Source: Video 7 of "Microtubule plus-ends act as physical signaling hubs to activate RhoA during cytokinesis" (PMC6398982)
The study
The authors use live TIRF microscopy of dividing Drosophila S2 cells, flattened on concanavalin A-coated glass, to follow microtubules and cytokinesis regulators and ask how microtubules tell the cell cortex where to contract.

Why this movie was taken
To follow active RhoA together with microtubules during division, in cells with no inhibitor or RNAi. Cells co-express EGFP-Rhotekin (green in the merge), a reporter that binds active, GTP-bound RhoA, and Tag-RFP-T-α-tubulin (red in the merge), which marks microtubules. TIRF shows mainly what lies close to the glass, at the bottom of the cell. Layout: top left, microtubules (labelled MT); top right, Rhotekin; bottom left, merge; bottom right, clock in min:s. The printed clock runs from 00:00 to 07:13; whether 00:00 is anaphase onset is not stated for this movie. The stated interval is 5 s after anaphase onset, but go by the printed clock. Scale bar 5 µm.

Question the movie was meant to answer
Where and when does the active RhoA signal appear in a dividing cell, and how does its position relate to the microtubules over time?

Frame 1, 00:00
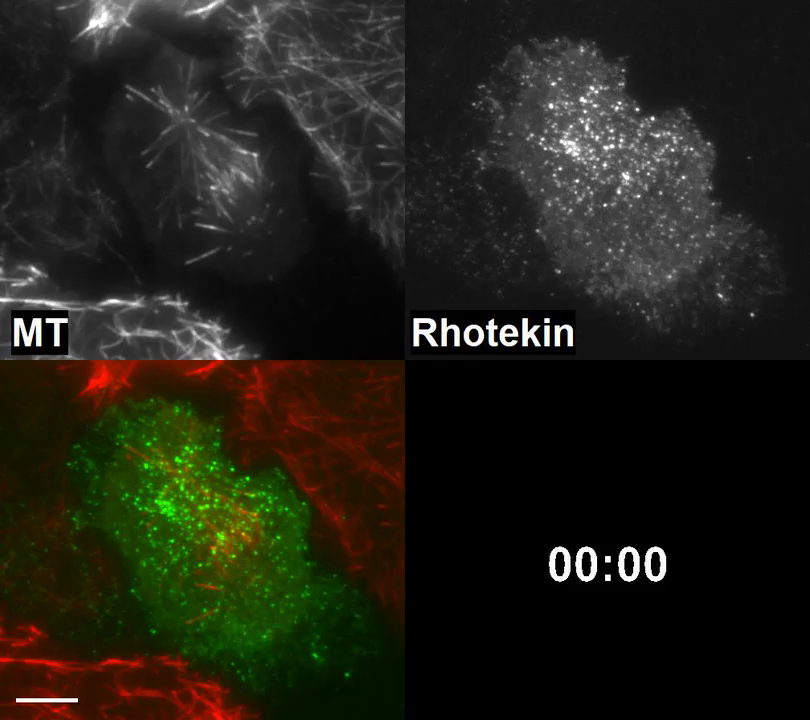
This Drosophila S2 cell is in mitosis and has yet to choose a visible place to cut itself in two. Its spindle reaches the basal cortex: one aster radiates astral microtubules near one pole, a bundle of fibres runs toward the cell middle, and only a few short microtubules mark the other side. The neighbours are probably in interphase, since they keep dense, criss-crossed microtubule networks.

From other work, anaphase microtubules help to concentrate centralspindlin and the chromosomal passenger complex at the midzone and equatorial cortex. There the RhoGEF Pebble (Ect2) loads RhoA with GTP, and active RhoA turns on the formin Diaphanous and, through Rho kinase, myosin II, building the contractile ring. Rhotekin binds RhoA-GTP, so its recruitment should report where this switch is on, and the movie asks whether that place follows the microtubules.

For now Rhotekin forms puncta scattered across the whole basal surface, somewhat denser beside the aster and spindle, with no equatorial band and no obvious furrow. RhoA activity therefore does not yet appear focused. Some puncta may be basal active RhoA, others reporter clusters or vesicles. The cell is probably in late metaphase or early anaphase; without a chromosome marker, I cannot tell which.

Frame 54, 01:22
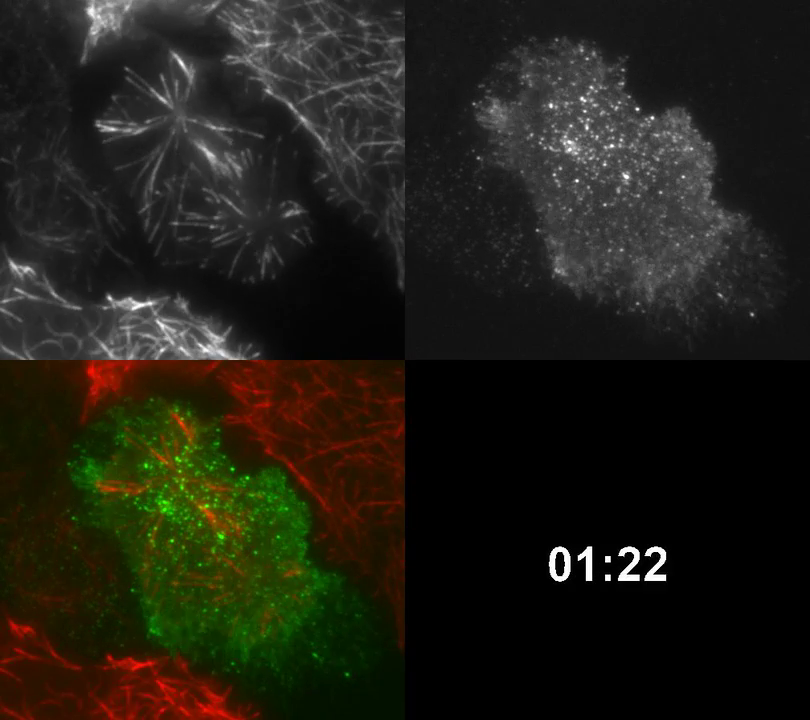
The cell has probably entered anaphase and is building its asters, so microtubules from both poles now explore the basal cortex. From about 00:45 the second pole, earlier marked by only a few short microtubules, fills out into a radial aster. The first aster's microtubules lengthen toward the cell edge and into the space between the poles, where the two arrays begin to meet. In other cells, falling Cdk1 activity at anaphase onset favours this growth; part of the second aster's appearance could also be the pole settling closer to the glass. The broad fan of spindle fibres narrows to a thin bundle, perhaps as kinetochore fibres shorten or leave the TIRF field.

RhoA has not focused at the equator, but it may already respond at one edge. A lateral bundle of the first aster reaches the cell margin from about 00:40, and Rhotekin just beyond its tips nearly doubles by 01:22, while basal puncta fade, possibly by bleaching. In S2 cells, anaphase plus ends carrying centralspindlin recruit Ect2 and activate RhoA within seconds of touching the cortex, at first near poles as well as the equator (PMC6784142). This patch fits that, although a ruffle could look the same. No equatorial band or furrow is visible.

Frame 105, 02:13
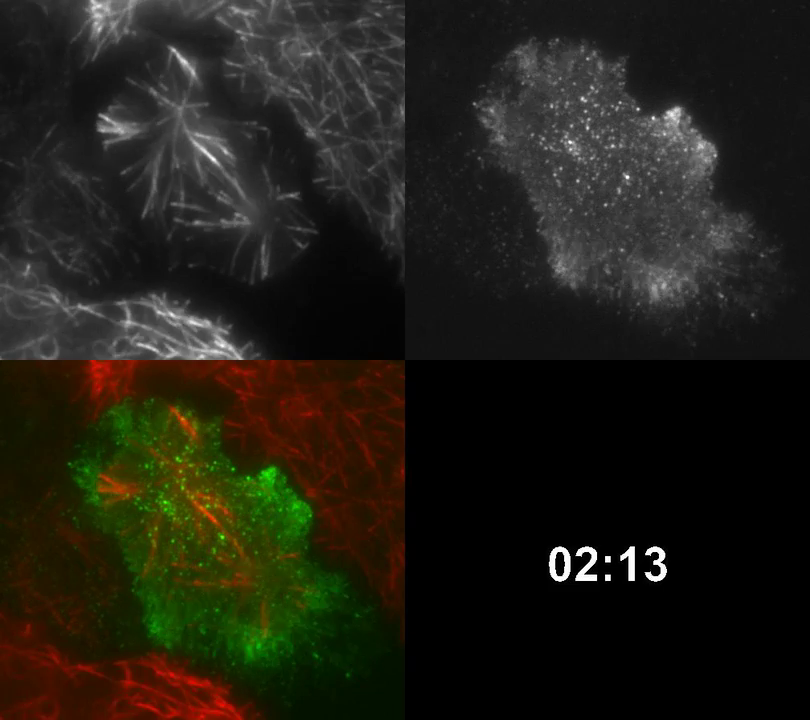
RhoA activity, as Rhotekin reports it, rises in several patches of the cell margin rather than as a band across the base. From about 01:31 Rhotekin brightens by about a quarter on a lobe of the edge that flanks the gap between the poles, roughly where the equator should meet the cortex. This may be equatorial RhoA-GTP, switched on by Pebble. By 02:13 Rhotekin has also risen along the margin beyond the second pole and, more weakly, just to the second-pole side of the equatorial edge opposite the lobe, while the patch at the first aster's lateral bundle holds its level. The rise is therefore not confined to the equator, and ruffling or closer membrane contact could contribute. Many basal puncta fade.

Microtubules now link the poles: by about 01:46 fibres from the first aster run almost to the second, probably as interpolar bundles, while the second aster thins on its side facing the lobe. The resolved tips mostly stop short of the lobe, so TIRF does not show direct contact. No furrow is visible yet.

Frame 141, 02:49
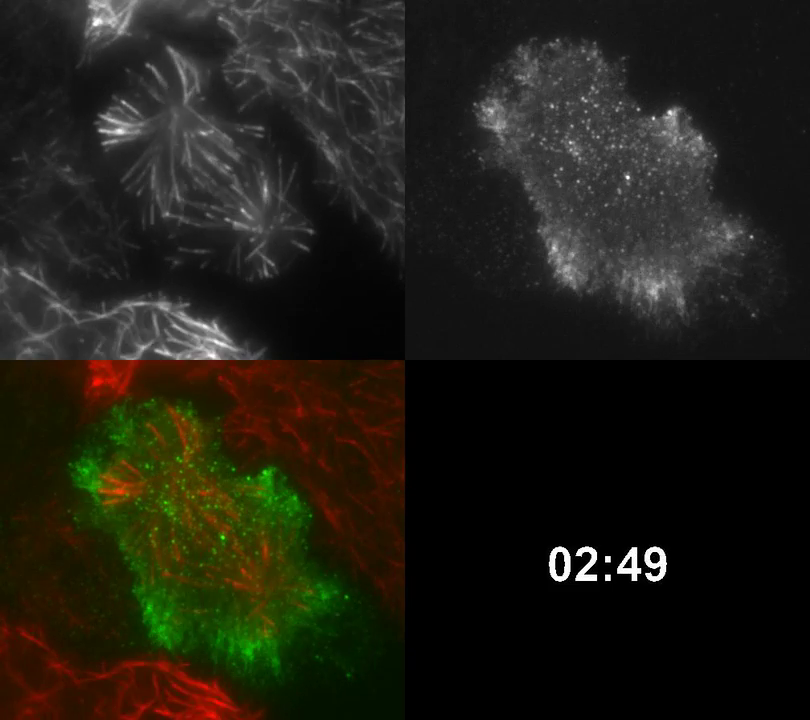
The asters are still filling out, while RhoA remains unfocused. The second aster regains microtubules on its side facing the lobe by about 02:37, and both arrays become more evenly radial. The thick fibre bundle between the poles gives way to several thinner fibres, perhaps because it disassembles, splays or lifts out of the TIRF field. By about 02:43 a few first-aster microtubules reach the base of the lobe, so astral plus ends now probe this presumptive equatorial edge.

Rhotekin does not rise there in response: the lobe loses most of its earlier gain. Instead Rhotekin climbs by about a third along the edge around the second pole, including the patch just to the second-pole side of the edge opposite the lobe, and it also brightens just beyond the first aster's lateral bundle. The last patch sits at microtubule tips, so local RhoA-GTP is plausible there. The streaky patches beyond the second pole lie outside the resolved tips, so ruffles or retracting membrane fit them as well. With no equatorial band or furrow, microtubule arrival alone has not visibly switched RhoA on across the equator.

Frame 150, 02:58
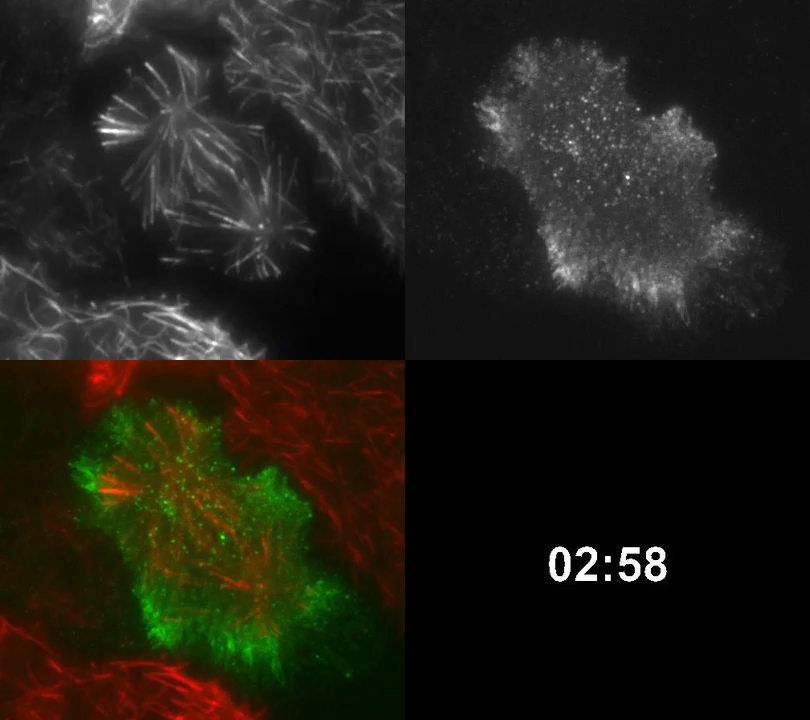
The asters hold their layout over these nine seconds, and the cell still shows no equatorial RhoA zone or furrow. Individual astral microtubules probably keep growing and shrinking: a few near the second pole change length, while the first aster's bundle at the cell edge and the fibres between the poles persist. Tubulin dims and recovers in the neighbours too, so that reflects imaging rather than depolymerization.

Rhotekin stays in streaky patches around the second pole and beside the first aster's bundle, and the equatorial lobe fades slightly. The marginal patch between the second pole and the equatorial edge opposite the lobe continues its slow rise, and the short microtubule segments that reach toward it become longer and clearer. They are probably the stretches of longer astral microtubules that run close to the glass. The patch was brightening before these segments became prominent, so their proximity does not show that they started it, though arriving plus ends could now reinforce RhoA there. Ruffling remains plausible too.

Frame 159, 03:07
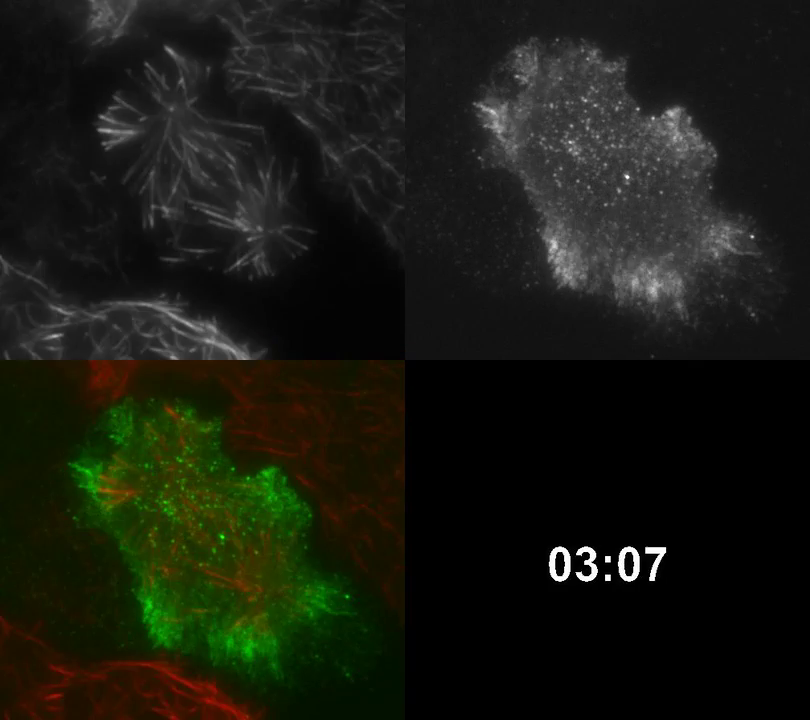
The cell still has not focused RhoA activity at its equator, while its astral microtubules make only small adjustments. A few second-aster microtubules facing the lobe reach slightly farther by about 03:01 and hold there, as expected of plus ends growing toward the presumptive equatorial cortex. Fibres between the poles and the short segments reaching the opposite edge persist. Tubulin also dims in the neighbours by 03:07, so this is not aster disassembly.

Rhotekin rises by about a tenth on the lobe at 03:04, but by 03:07 it is back at its earlier level, while the patches around the second pole stay high with streaks extending outward beside the pole. So brief a rise suggests a fluctuating edge rather than RhoA committing to a contractile zone. The outward streaks probably mark membrane folds or retraction fibres, with any local RhoA-GTP superimposed. No furrow is visible.

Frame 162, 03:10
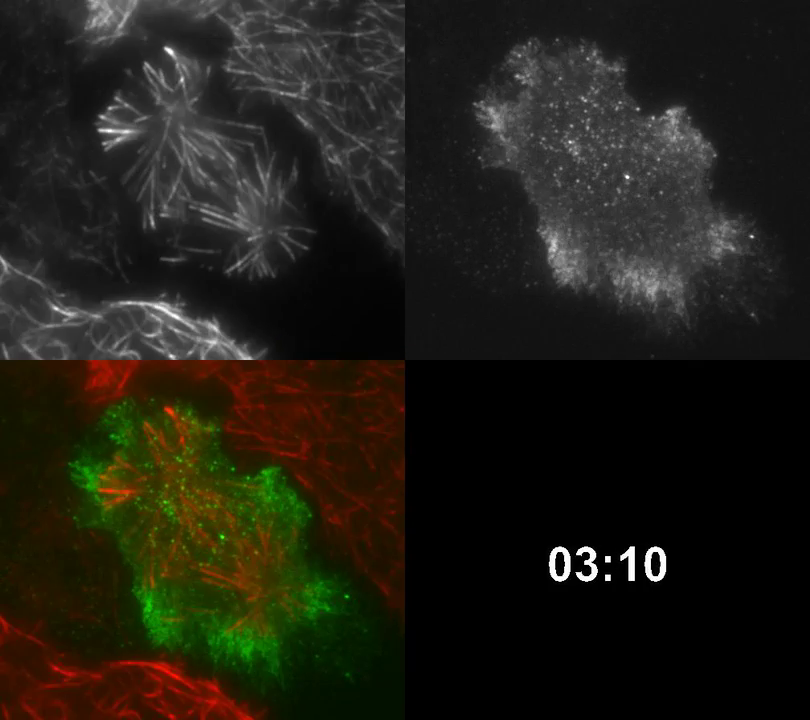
The cell makes no decisive move in these three seconds: its asters keep their layout, and RhoA activity still has no equatorial focus. Tubulin brightens in the neighbours as well, so the sharper asters reflect imaging rather than a burst of polymerization.

Near the base of the lobe, the outermost microtubules from the two poles now visibly converge, tip to tip or nearly so. One second-aster microtubule seems to reach a first-aster tip, although the brighter signal may simply reveal a fibre that was already there. Such meeting points are where overlapping plus ends could later gather centralspindlin and Pebble, but neither is labelled here.

Rhotekin does not respond at this site: the lobe holds its level, and the patches around the second pole change by only a few percent. Meeting tips therefore do not produce a visible RhoA response within these seconds. No furrow is visible.

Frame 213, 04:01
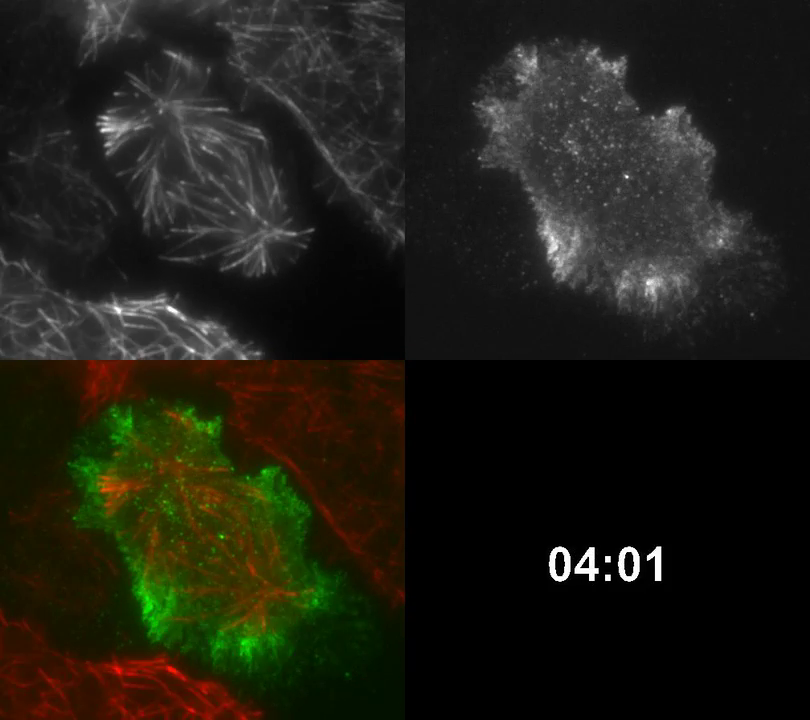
The cell is turning two separate asters into a more connected array, but RhoA activity is still not focused at the equator. From about 03:34 the second aster sends longer microtubules toward the first. By 04:01 fibres from both poles run alongside one another, some arching past the base of the lobe and others converging near the opposite equatorial edge. This strengthens the earlier hint of meeting arrays. Antiparallel overlaps probably form here, though TIRF cannot show polarity. The first aster's bright fibres facing away from the equator fade, perhaps by depolymerizing or lifting from the glass, while its lateral fan persists.

Rhotekin strengthens from about 03:25 on the margin between the second pole and the edge opposite the lobe, and stays raised. Second-aster fibres point toward this patch, but Rhotekin also concentrates beyond that pole, and the lobe shows no matching sustained rise. Local RhoA-GTP is possible; retracting or ruffling membrane fits too. Basal puncta fade further, and no furrow forms.

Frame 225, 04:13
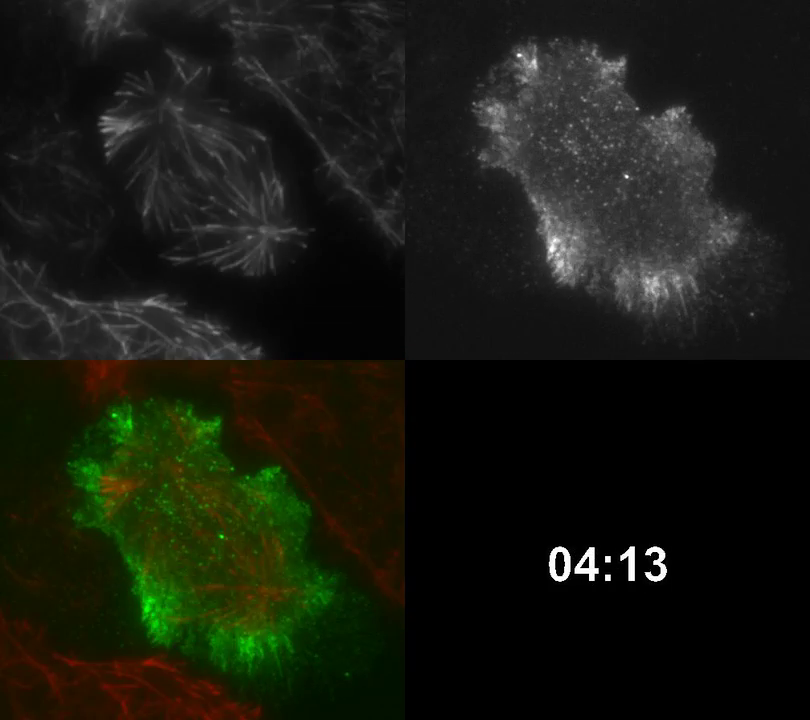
The cell keeps its two asters closely interlinked over these twelve seconds, without yet focusing RhoA activity or starting a furrow. Individual microtubules are probably still growing and shrinking at their plus ends. Several second-aster fibres facing the lobe gather into a closer group by 04:10, while the first-aster fibres arching toward them keep roughly the same reach. This could be early bundling of overlapping ends, but it could equally be fibres shifting closer to the glass. Tubulin dims in the neighbours too by 04:13, so the fainter asters do not mean disassembly.

Rhotekin does not dim with tubulin. Its brightest focus beyond the second pole gives way to several outward-pointing streaks, which fits membrane folds or retraction fibres better than a contractile zone. The patch between that pole and the edge opposite the lobe stays raised, with second-aster fibres still directed toward it, but the lobe gains no comparable signal. One-sided RhoA activation near the equator therefore remains possible but unproven.

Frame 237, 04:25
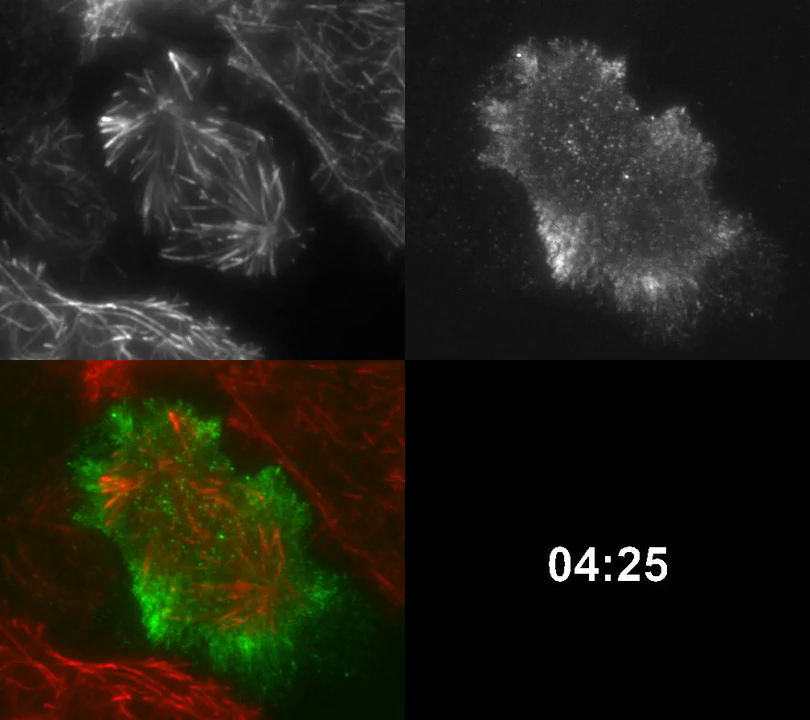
The cell is remodelling its asters unevenly, while RhoA activity still has no defined equatorial zone and no furrow forms. The second aster loses reach on its side facing away from the first: fibres crossing beyond that pole at 04:13 are mostly reduced to short or faint segments by 04:19 and stay so as tubulin recovers in the neighbours. They probably depolymerized or lifted from the glass. Its fibres facing the lobe persist and look more bundled. This is not general polar loss, because a pair of first-aster fibres pointing away from the equator strengthens by 04:25, so those noted as fading at 04:01 may have left the TIRF field or regrown.

Rhotekin rises by about a tenth on the flat base between the asters from 04:22, while the base beneath the poles does not. This may be a first flicker of RhoA activity near the equator, but it is too weak and diffuse to call a zone. At the margin, the streaks beyond the second pole soften into a more compact focus, as expected of shifting folds. The patch toward the edge opposite the lobe stays raised, with second-aster fibres still directed toward it, and the lobe does not rise.

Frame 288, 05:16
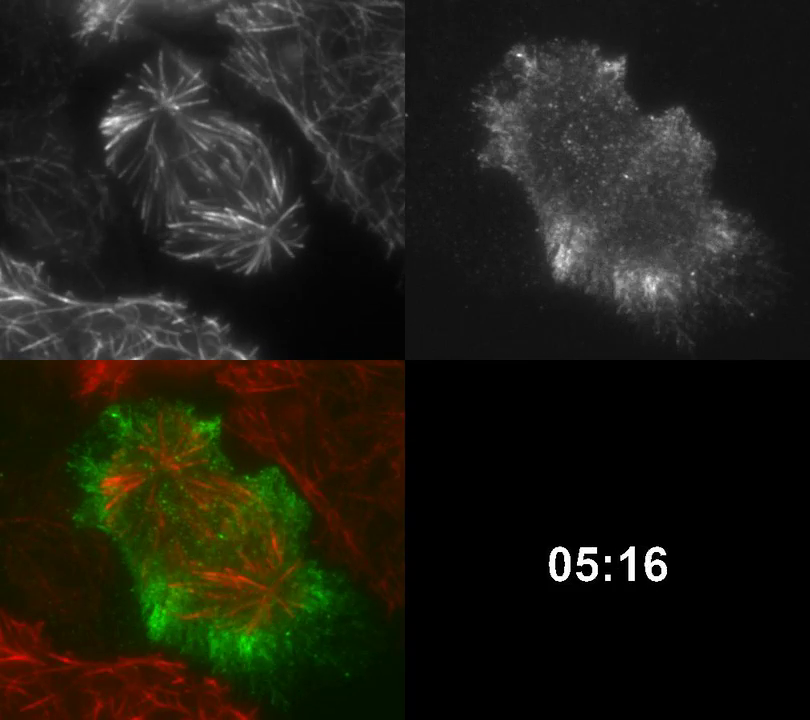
The cell rebuilds both asters into nearly complete radial arrays, and a faint equatorial RhoA signal begins to appear between them. The first aster's bright pair of polar fibres is gone by about 04:40, and many finer microtubules spread around that pole by 05:07. The second aster also regains outward fibres, forming a clear star by 05:16, so the polar loss noted at 04:25 was temporary. Plus-end regrowth is likely, although the poles settling closer to the glass could add to it. Fibres arching past the base of the lobe persist, and second-aster fibres toward the opposite edge become a denser bundle, keeping both equatorial edges within microtubule reach.

The weak rise on the base at 04:25 falls back by 04:34. It returns slowly from about 04:55, and at 05:16 Rhotekin between the asters is about a quarter above its 04:49 level, mostly on the lobe side, while the base beneath both poles stays flat. This probably marks RhoA activation starting at the equatorial base. The patch toward the opposite edge passes its peak near 04:43 and softens even as the nearby bundle thickens, so microtubule density there does not set its level. Rhotekin also brightens beyond the second pole with thin outward streaks. No furrow is evident.

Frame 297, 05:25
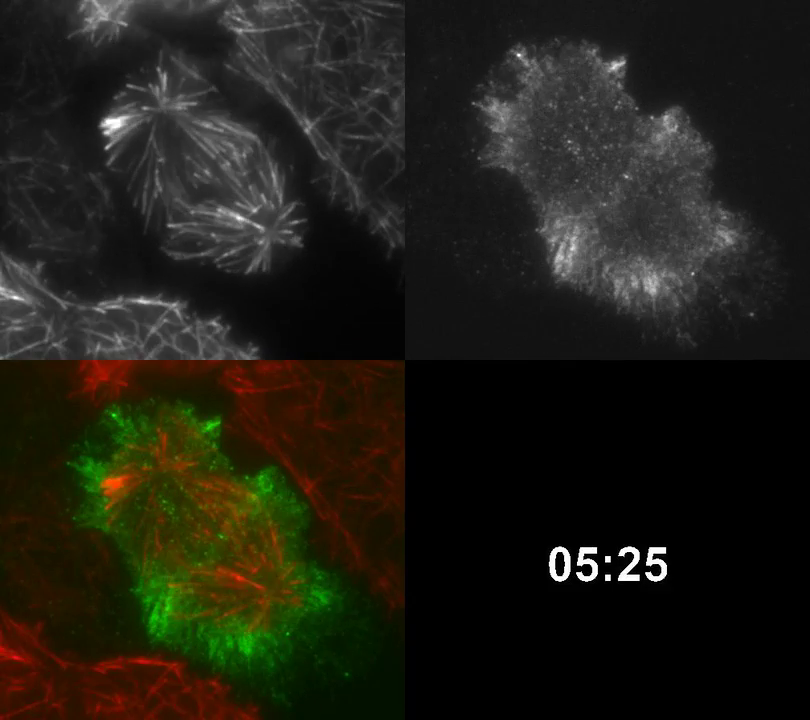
The cell keeps its faint equatorial RhoA signal and begins to extend it toward the edge opposite the lobe. Rhotekin rises on the opposite half of the base between the asters over these nine seconds, while the lobe half eases slightly from its 05:16 level. The base beneath both poles stays flat, so this is selective for the equator rather than a brighter image. A stripe is now faintly traceable, though still weaker than the patches at the margin.

The first aster redistributes its microtubules. Its lateral bundle draws into a more compact shape by 05:25 without a net gain in tubulin relative to the neighbours, and the fine fibres facing away from the equator shorten by 05:22. These polar fibres may have depolymerized or lifted from the glass. Arrays from both poles still arch past the lobe's base.

Rhotekin gains a small focus by 05:25 on the part of the lobe nearest the first aster, close to these arching fibres, and rises slightly beside the lateral bundle, while the compact focus beyond the second pole spreads into outward streaks. RhoA-GTP could be forming at the lobe focus, but it is small and brief. The existing notch beside the lobe does not deepen into a furrow.

